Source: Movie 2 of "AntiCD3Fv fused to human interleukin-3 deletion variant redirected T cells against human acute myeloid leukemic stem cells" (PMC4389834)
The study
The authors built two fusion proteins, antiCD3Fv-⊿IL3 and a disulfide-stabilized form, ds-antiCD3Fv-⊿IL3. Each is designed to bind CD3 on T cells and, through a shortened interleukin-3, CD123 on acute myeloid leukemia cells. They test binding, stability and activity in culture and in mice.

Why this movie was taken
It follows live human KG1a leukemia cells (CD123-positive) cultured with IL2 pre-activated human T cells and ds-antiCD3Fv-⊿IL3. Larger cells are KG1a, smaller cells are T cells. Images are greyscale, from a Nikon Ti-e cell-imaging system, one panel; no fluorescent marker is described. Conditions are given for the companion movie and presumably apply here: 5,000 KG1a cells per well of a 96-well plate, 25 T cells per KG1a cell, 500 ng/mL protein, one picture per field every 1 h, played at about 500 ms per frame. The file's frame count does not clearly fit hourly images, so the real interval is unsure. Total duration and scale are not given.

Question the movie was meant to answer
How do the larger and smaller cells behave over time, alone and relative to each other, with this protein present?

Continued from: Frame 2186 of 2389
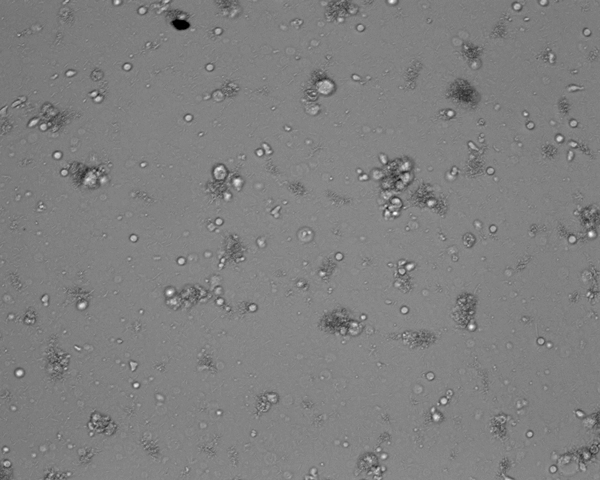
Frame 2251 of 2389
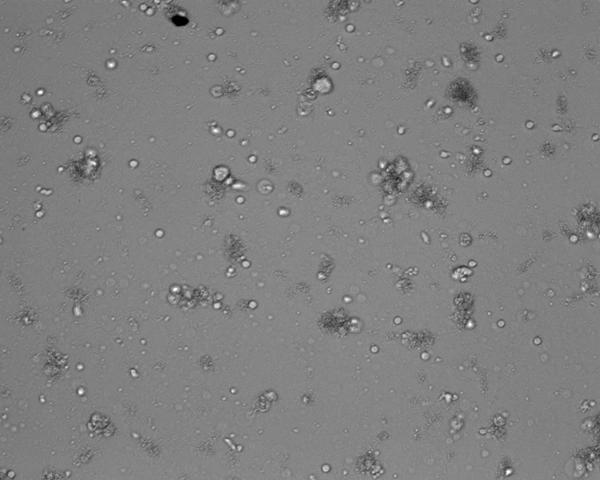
Small cells are still engaging and releasing KG1a targets, and few intact targets are left. The survivor of the touching pair, which had outlasted its fragmented neighbour for most of the movie, has now lost its round body and is a ragged streak of bright pieces in dark debris, so it has probably died. Small cells lay against it for many images beforehand, so contact came long before collapse.

The squarish KG1a cell that lay fringed below the central aggregate is gone from that spot. In the same image step a bright, lobed mass of similar size, touched by a round small cell, appeared above old debris farther off. If it is the same cell, it detached with its fringe still on it, so its link to the aggregate was loose. The lobes could be terminal blebs or attached T cells. The aggregate has lost its projecting elongated cells and drawn in again, so those cells left or rounded up.

The formerly angular KG1a cell stays rounded, but the neighbour beside it is now tapered and seems joined to it through a small body. This fits a polarized T cell in contact, with no visible damage yet. In the lower pair, the granular member has lost its clear round outline, supporting its probable death. The upper survivor remains smooth. The pale cell, if correctly tracked, has drifted but keeps its thin edge.

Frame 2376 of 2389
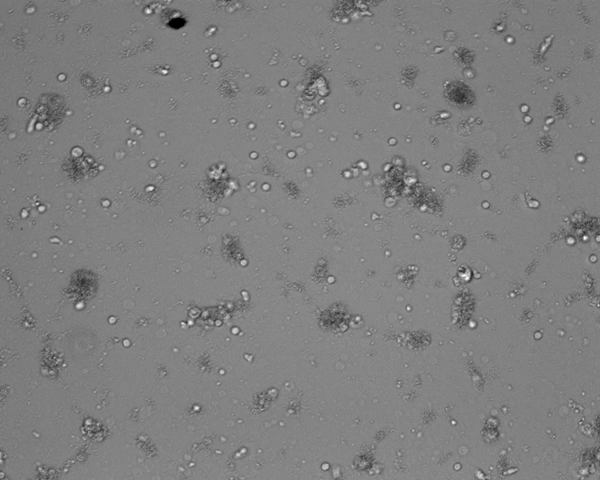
The two clearest remaining KG1a survivors have now failed or begun to. The formerly angular cell was still round in the next image, with a pale, ragged body on one side and the tapered small cell close on the other. One image later the pale body had gone and the cell was still round, with a bright small cell at its edge; in the last image it was a rosette of bright lobes. Attachment, a delay and then abrupt fragmentation is the order expected of CD3–CD123-bridged killing, although the partner's identity is unproven and attached small cells could add to the rosette. The upper survivor lost its smooth outline at the first of these images and has stayed lobed and angular in all three, which leans toward death rather than a passing change of shape.

The lobed mass I linked to the squarish KG1a cell loosened into a string of blebs, supporting its death; a compact, bright body then appeared there, perhaps a contracted remnant or a newly arrived cell.

Small cells remain active on old debris: on the touching-pair survivor's remains, one forked form was later replaced by round bodies, and rod-shaped cells cling to another clump. These are probably T cells, still motile and outlasting most of their targets, but without a control culture the protein's contribution cannot be read here.

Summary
The protein is designed to join CD3 on T cells to CD123 on KG1a cells, so that the T cell is triggered to kill without normal antigen recognition. At frame 1, dozens of KG1a cells were round and refractile, though some had already blebbed. Death then spread through the population one cell at a time. An automatic count of isolated, smooth, round large cells, which misses touching ones, fell from 23 at the start to 6 by frame 591 and 3–4 around frame 1236, and stayed at zero from about frame 2100. The largest cell was smooth until it fragmented between two images, by frame 591. A few cells lasted far longer while changing shape reversibly and exchanging small partners: one died by about frame 1586, and the survivor of an early pair by about frame 2251. Some cells ended pale and balloon-like rather than blebbed; one was ballooning from the first images, and others from about frame 1736. By frame 2376 no clearly smooth, round KG1a cell was left in the field, while small, compact round cells, probably T cells, showed no comparable fall. The file holds 48 distinct images, about 50 frames each, so hourly imaging would make this roughly two days; that is inferred.

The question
Partly. Large cells mostly began round, deformed, and ended as blebs or debris, while many small cells stayed compact and a few became elongated or forked. Small cells repeatedly touched large ones. In some cases attachment preceded collapse (by frames 291, 1586, 2251 and 2376). Others died without visible partners (frames 486 and 591), and some tolerated contact across many images (frames 741–1236). Population loss is clear in frames 1, 591, 1236, 1836 and 2376, although drift moves cells in and out of view. The movie cannot show that the protein caused contact or death: there is no T-cell label or death marker, brief contacts between images are missed, and the companion movie, which uses the non-stabilized protein and also shows blebbing and loss of round cells, is not a protein-free control.

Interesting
1. *Contact without prompt death, with reversible deformation.* Two KG1a cells can be followed through dozens of images of contact and shape change before they died. In melanoma targets, several closely spaced sublethal hits add up and isolated ones are repaired, whereas B-lymphoma targets die in a yes/no manner (PMC8410835); these leukemia cells might lie between. Moderately sure of the reversals, less of partner identity. Test: minute-scale imaging with labelled T cells and calcium and caspase reporters in KG1a.

2. *Two apparent death forms.* Most cells blebbed abruptly, while a few became pale, thin-walled balloons around granular contents, one of them already failing at frame 1. This could separate apoptotic breakup from perforin lysis or from secondary necrosis, the lytic phase of apoptotic cells that are not cleared (PMC5216131). Low to moderate confidence, because focus and tracking interfere. Test: annexin V and a membrane-impermeant dye, with caspase or perforin inhibition.

3. *Debris as a possible decoy.* Some bleb masses aged where they lay into fine-grained, dark clumps, with small cells on them (frames 1836 and 2376), but the two densest clumps appeared already formed, about frames 2055 and 2255, and must have settled or drifted in. Without many phagocytes, remnants retaining CD123 and bound protein might hold T cells away from live targets. Fairly sure of persistence; the decoy idea is a guess. Test: stain debris for CD123 and protein, then compare killing with debris added or removed.

